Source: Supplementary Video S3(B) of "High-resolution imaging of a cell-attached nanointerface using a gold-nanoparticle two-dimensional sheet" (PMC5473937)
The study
The authors culture cells on cover slips carrying a two-dimensional sheet of self-assembled gold nanoparticles, whose localized surface plasmon resonance confines light close to the sheet, and test it as a substrate for fluorescence imaging of the cell-attached surface, compared with bare glass. Most experiments use fixed cells with labelled actin.

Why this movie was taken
It is part of the live-cell test. NIH-3T3 fibroblasts stably expressing Venus-paxillin (a fluorescently tagged focal adhesion protein; shown in grey, brighter means more signal) were left overnight on a gold sheet covered with 10 nm of SiO2, then filmed at 37 °C. Excitation 514 nm, laser 1 mW, at normal incidence (0°); a companion movie, S3(A), uses 75°. Single panel, 10 frames, no image processing. Exposure 10 s and interval 10 s; whether frames start 10 or 20 s apart is not clear. Played at 3 frames/s. No clock or scale bar is printed; the scale of this file is not known.

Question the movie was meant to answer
Where is the paxillin signal in living cells on the sheet under normal-incidence light, what shape does it have, and does it change over time?

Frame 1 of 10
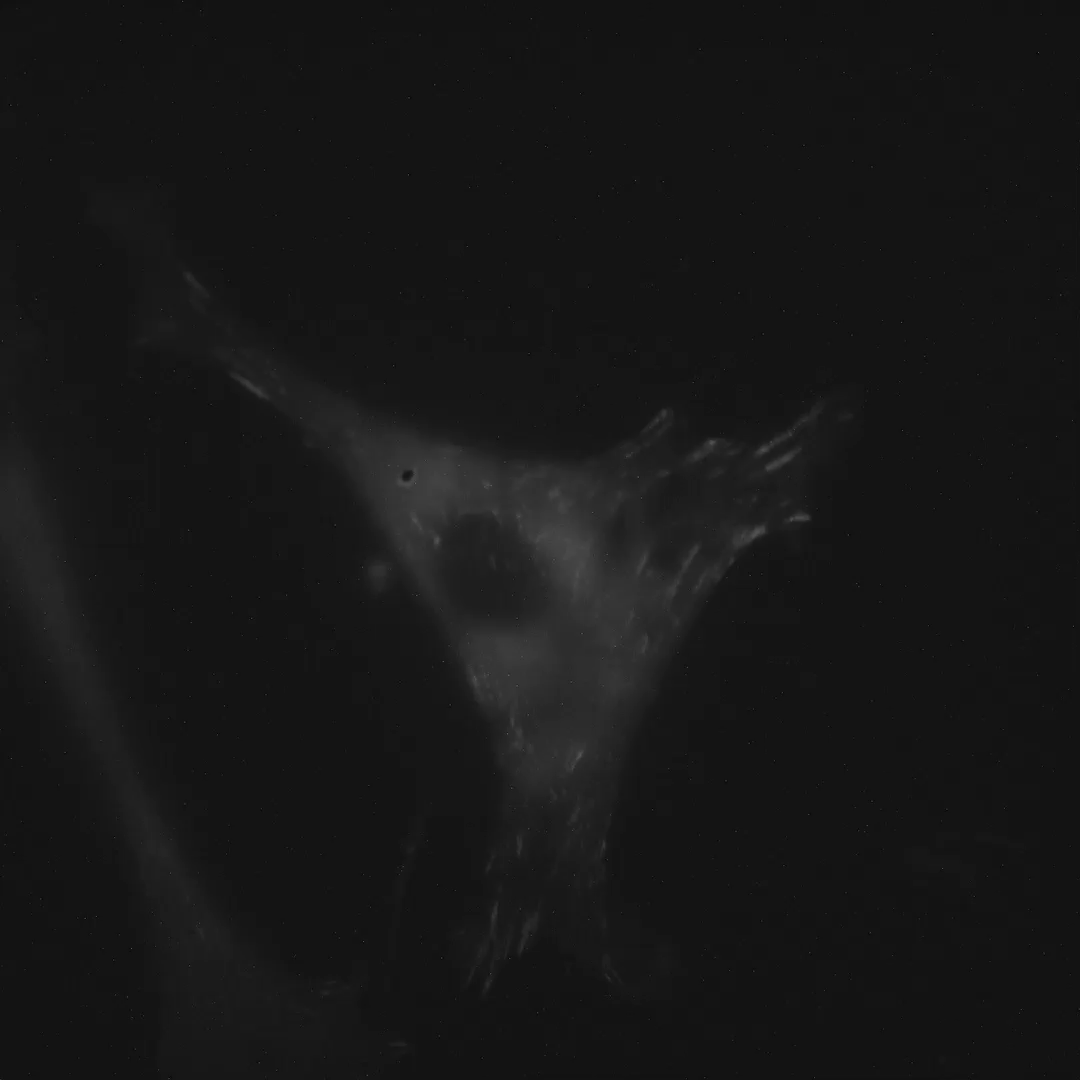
This fibroblast has spread overnight and holds the SiO2-covered sheet mainly through focal adhesions in its three arms. In fibroblasts generally, integrins bind matrix proteins adsorbed to the surface, and paxillin joins the complex on their cytoplasmic side, helping to recruit signalling and actin-linking proteins. Actomyosin pulls on these sites, so they mature into streaks aligned with the force, while paxillin exchanges with a soluble pool within seconds to minutes.

Here Venus-paxillin marks short, narrow streaks, densest in the broad, fan-like arm and at the end of another, with a few along the long thin arm. Most run roughly along their arm, and some line the concave edges between arms, as expected if the cell is under tension in three directions; actin is not labelled, so that is inferred. Smaller spots lie under the cell body. The haze around the dark oval, probably the nucleus, is likely cytosolic paxillin, strongest where the cell is thick, since normal-incidence light may also excite protein above the sheet. The neighbouring cell shows mostly this haze, with only a few faint streaks near its end.

The movie asks whether these adhesions grow, slide or dissolve over a few minutes. One frame cannot tell stable from changing ones.

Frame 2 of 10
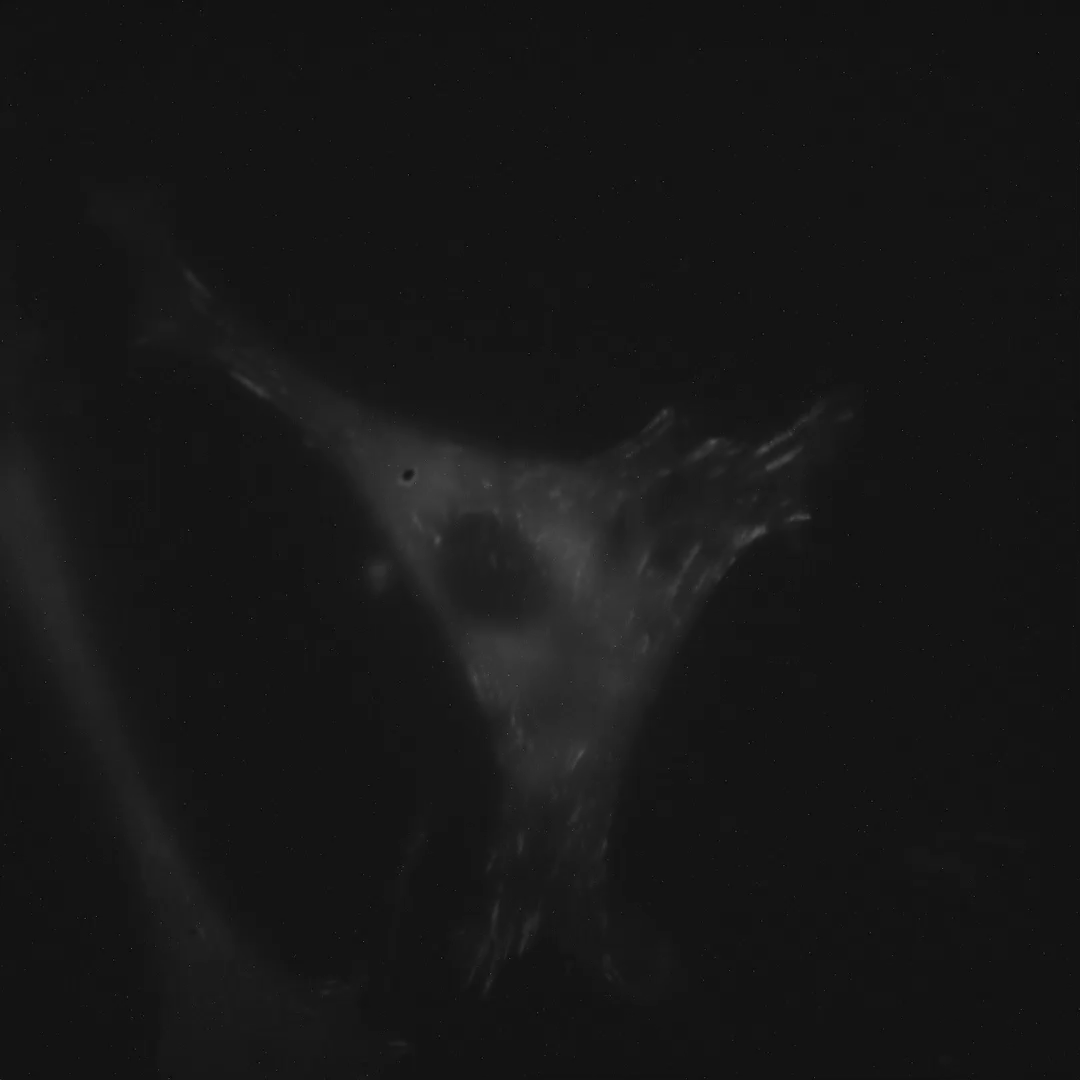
The fibroblast keeps its grip on the sheet unchanged over this 10 to 20 s step: the Venus-paxillin streaks in all three arms keep their position, length and angle, and the concave edges between the arms have neither advanced nor retracted. The spots beside the nucleus also stay put, and small differences in brightness are no larger than flicker.

This fits established adhesions, which in other fibroblast studies typically last minutes to tens of minutes and slide too slowly to show over such a short step. A steady streak does not mean still molecules: paxillin is probably binding and leaving all the time, but while the two rates balance, the amount at each site stays constant, and only bleaching a spot and watching it recover would reveal the exchange. The 10 s exposure would also blur any briefer flicker at small, new adhesions.

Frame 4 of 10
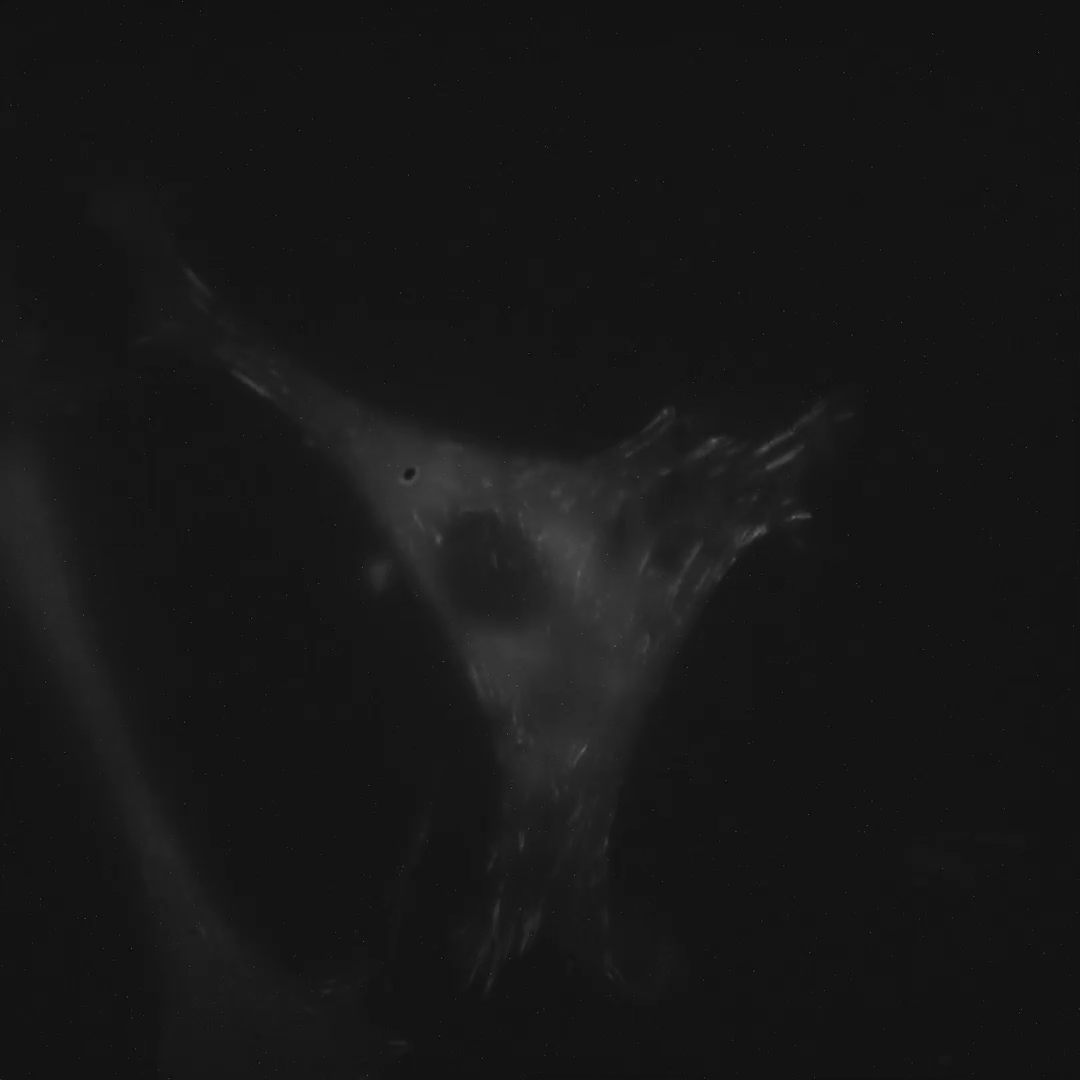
The fibroblast keeps most of its grip over these further 20 to 40 s, but a few adhesions have begun to creep inward. In the fan-like and long arms the Venus-paxillin streaks hold their places and angles. In the lower arm, the bright streak midway along has lost a little from its outer end, and a streak where this arm joins the cell body has shifted slightly toward the body. The whole field drifts a little, but these streaks move relative to the rest. Such sliding fits an adhesion that yields to inward actomyosin pull, losing paxillin at its outer end faster than at its inner end; force was not imaged. Several streaks look slightly crisper across the cell at once, so a small focus change explains that better than paxillin recruitment.

The thin margins also change a little. The dim edge between the fan's outer streaks has drawn back slightly, a faint patch now fills part of the gap beside its uppermost streaks, and a faint spot marks its lower outer corner, where only diffuse signal was visible before. The neighbouring cell shows a very dim bulge toward the long arm. Fibroblasts often probe with thin flaps like these while older adhesions carry the load.

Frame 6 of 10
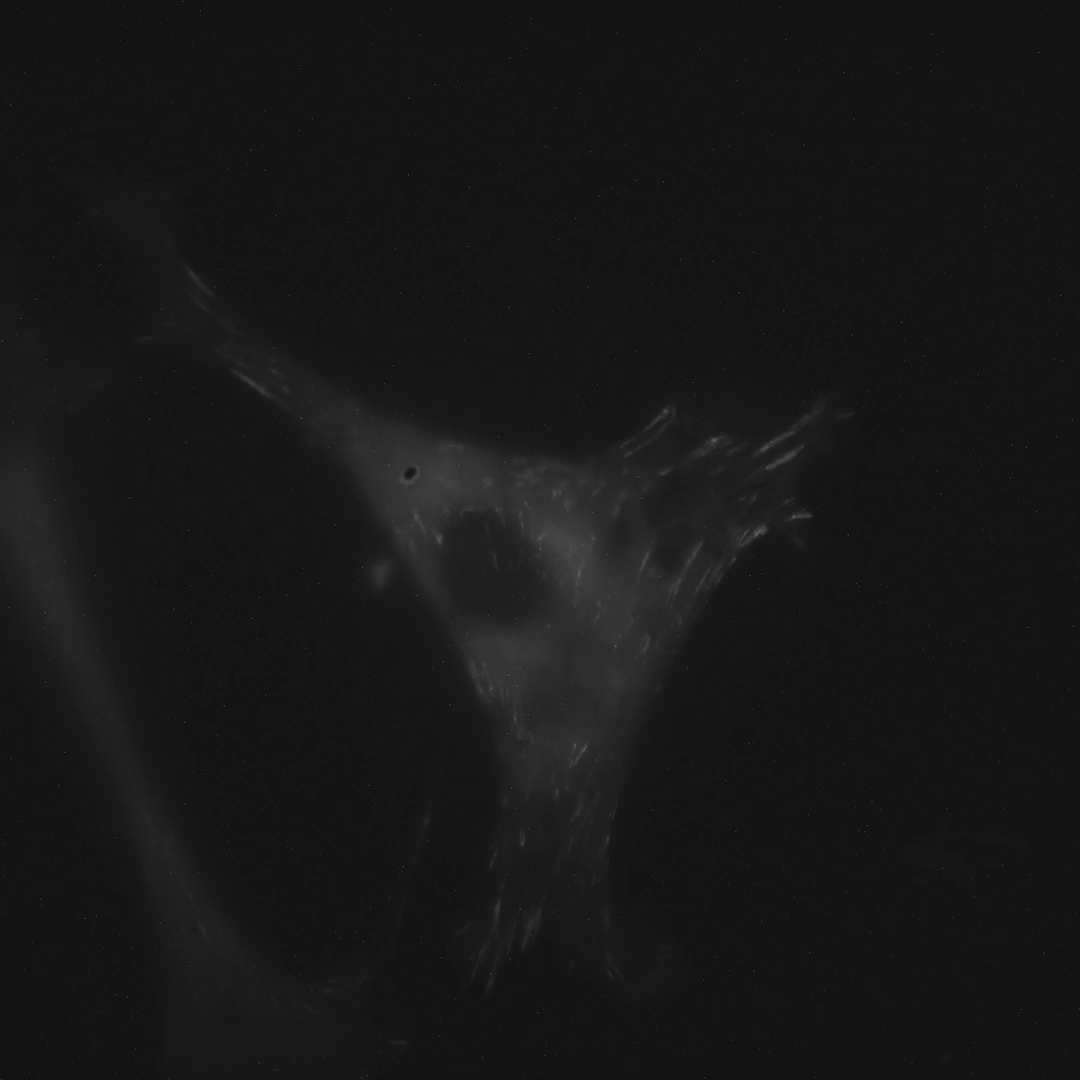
The fibroblast keeps the same set of adhesions, now for 50 to 100 s, but some in the lower arm continue to slide toward the cell body. The bright streak midway along this arm has again shortened from its outer end, and the one on the arm's concave edge has moved inward by a noticeable part of its short length. The outermost streaks of the same arm and those of the fan and long arm stay where they were, so this is local yielding rather than a shift of the whole cell. Streaks and spots also look sharper together, more likely focus and finer image encoding than paxillin recruitment.

Thin edges are active at several places. The spot at the fan's lower outer corner has brightened and is joined to the outermost streak by a dim web, while the patch at the fan's upper edge persists. These could be small protrusions or ruffles carrying cytosolic paxillin. The clearest change is in the neighbouring cell, whose bulge toward the long arm is brighter and now holds a small spot near its tip. That may be a new protrusion beginning to adhere, or membrane already there settling closer to the sheet. Fibroblast flaps last only if adhesions form beneath them, so whether the spot grows matters.

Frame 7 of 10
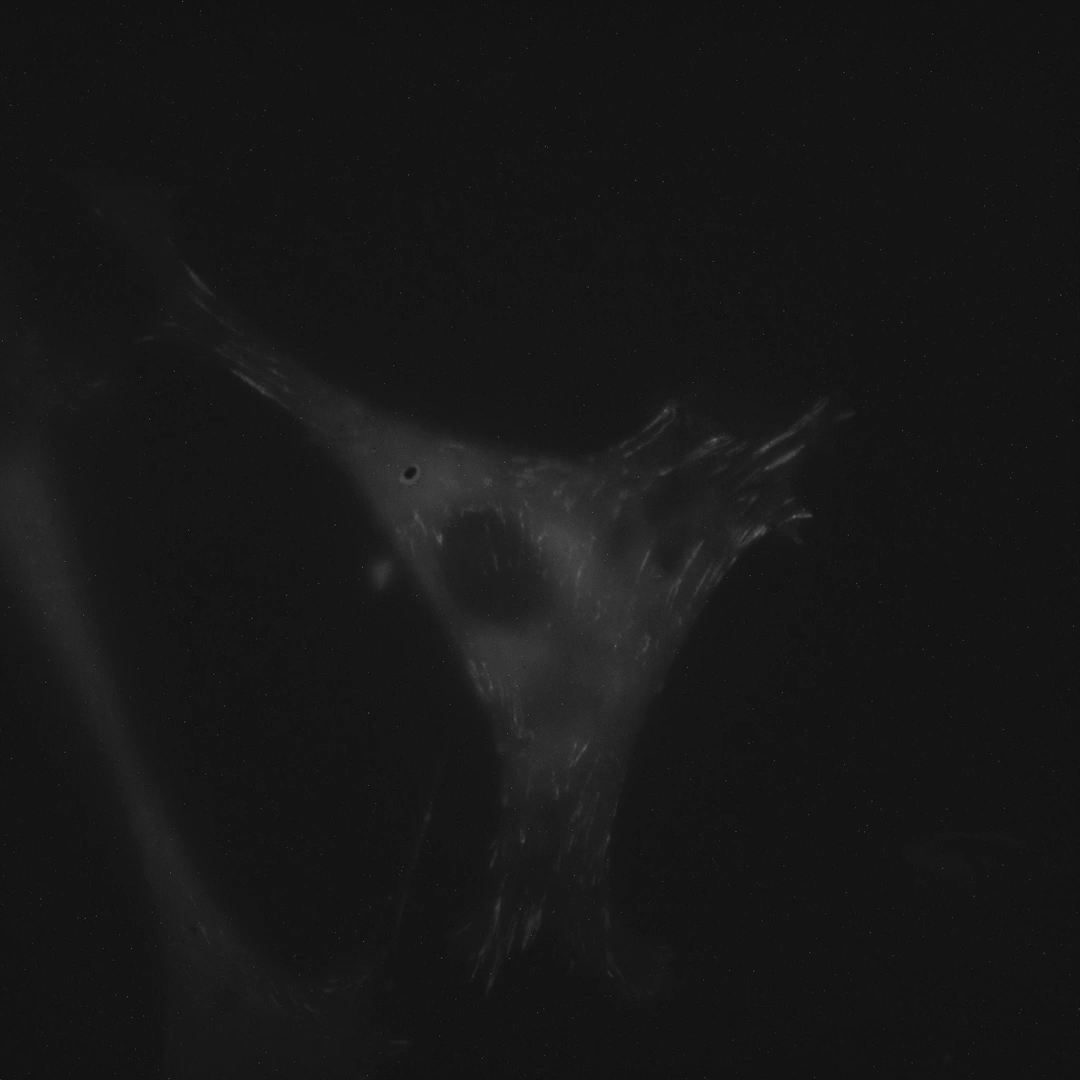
The fibroblast's lower-arm adhesions make their largest inward step yet, while its other anchors hold. The bright Venus-paxillin streak midway along the arm has now moved by about a quarter of its length since the start, mostly by loss at its outer end, and the short streak on the arm's concave edge has also advanced toward the body. This resembles adhesions sliding under actomyosin pull, although force is not measured here. Streaks in the fan and long arm keep their places.

The thin edges keep changing too. The web at the fan's lower outer corner is still there but its tip has dimmed. The lobe beside the end of the lower arm has lost signal along its outer margin and looks narrower, as if that edge were drawing in or lifting from the sheet. The neighbouring cell behaves differently: the spot in its bulge has lengthened into a short streak, which suggests that this protrusion is building an adhesion rather than folding back. In fibroblasts generally, actin polymerisation can push and fold a thin edge within seconds, whereas loaded adhesions rearrange over minutes.

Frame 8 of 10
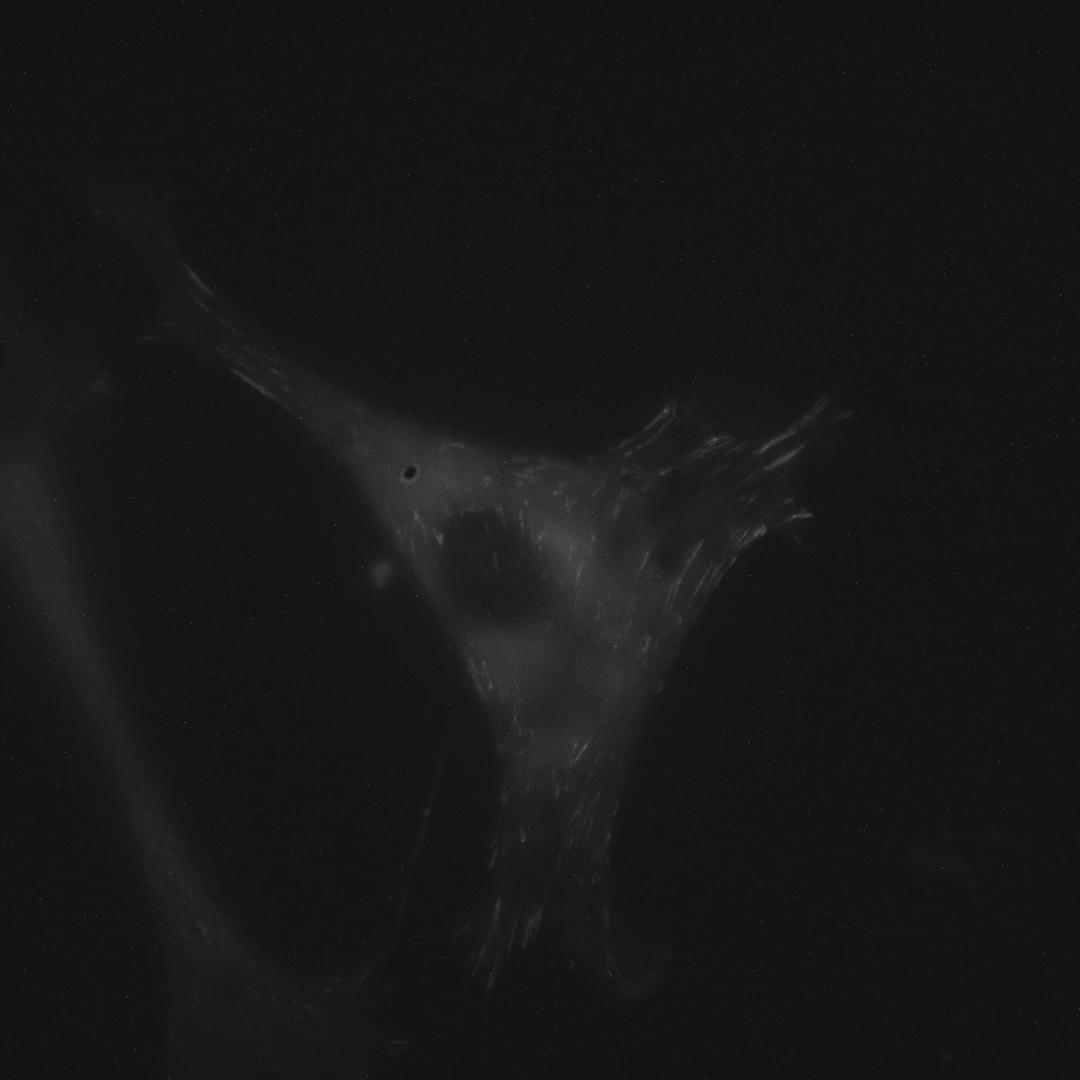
The fibroblast gives up a thin flap at the fan while the neighbouring cell consolidates one. The small web below the outermost streak of the fan-like arm has shrunk to a thin strand ending in a faint spot, with no new Venus-paxillin streak where the web was. That fits a ruffle or brief protrusion that folded back for lack of adhesion, though a flap that lifted off the sheet would also dim. The lobe beside the end of the lower arm keeps its brightness over most of its area; its outer margin remains drawn in, and the curved rim at its base is easier to see.

The neighbour's bulge toward the long arm is clearly brighter and better outlined, with a streak near its tip and a spot at its lower edge. Paxillin gathering there suggests a protrusion that is gaining a hold.

Streaks in the fan and long arm and spots under the nucleus keep their places, now over 70 to 140 s. In the lower arm the two sliding adhesions have moved further toward the body, and the broad streak near the arm's end has lost signal at its outer tip. The outermost pair of streaks there stays fixed, so the arm has not let go.

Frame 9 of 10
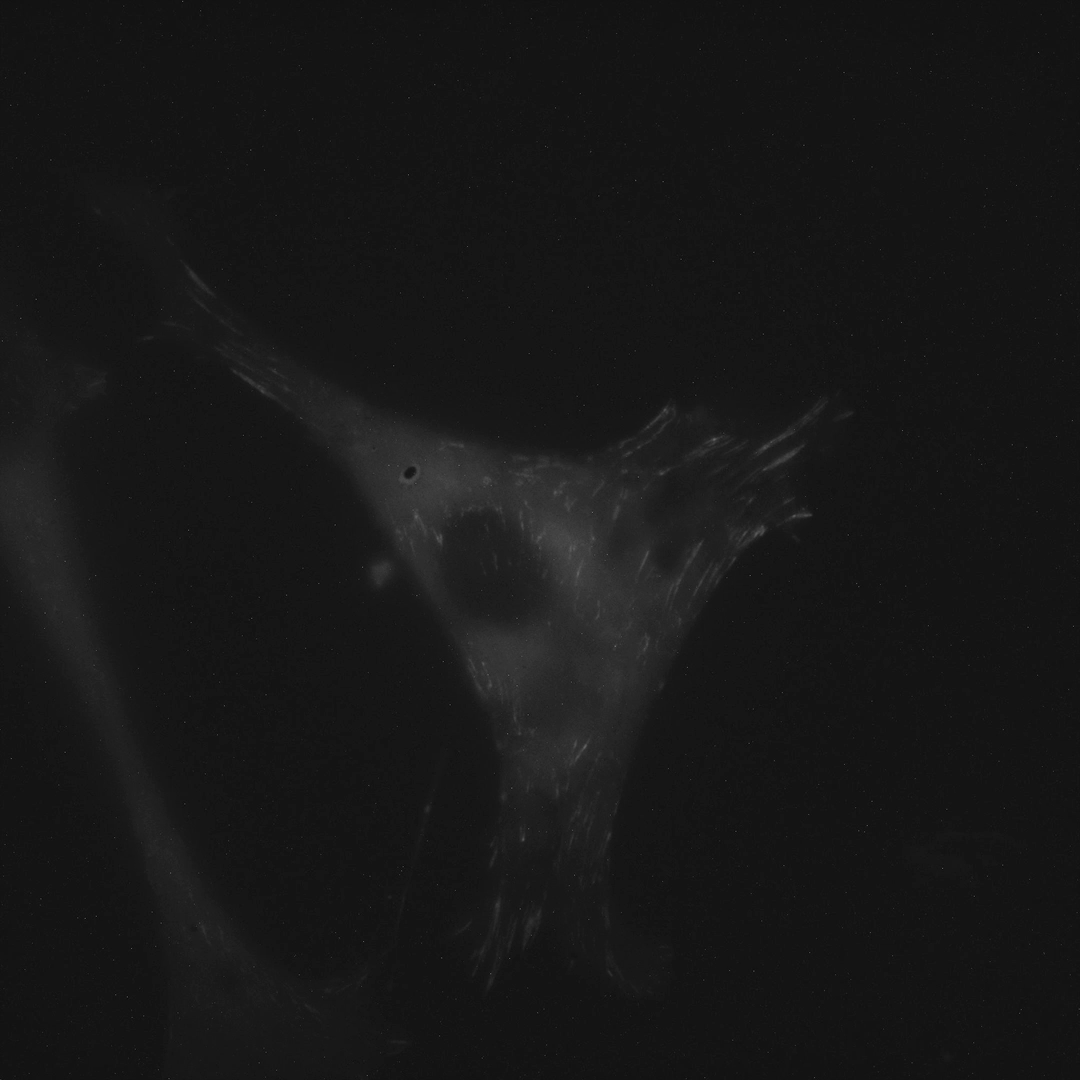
The fibroblast keeps probing with thin edges while most anchors hold. The diffuse patch beyond the fan's upper edge, beside the tip of its uppermost streaks, has brightened and may be a small ruffle. The fan's lower corner keeps only its thin strand and spot. The lobe beside the end of the lower arm has changed little: it is slightly brighter inside, but its outer margin is still drawn in, so it has not clearly spread again. None of these sites has gained a clear Venus-paxillin streak.

The neighbouring cell's bulge now stands out as a lobe with bright short streaks near its tip. That contrast suggests why one flap lasts and others fade: probably, the lobe that collects paxillin has linked its actin to the sheet. Membrane touching down close to the sheet could brighten too.

A bright bead on the thin strand lying between the two cells has moved a little further away from the neighbour's end. Its steady travel suggests material carried along a thin membrane process, though what it is cannot be told from paxillin alone.

Streaks in the fan and long arm and spots under the nucleus keep their places, now over 80 to 160 s. The sliding adhesions in the lower arm creep only slightly further in this step.

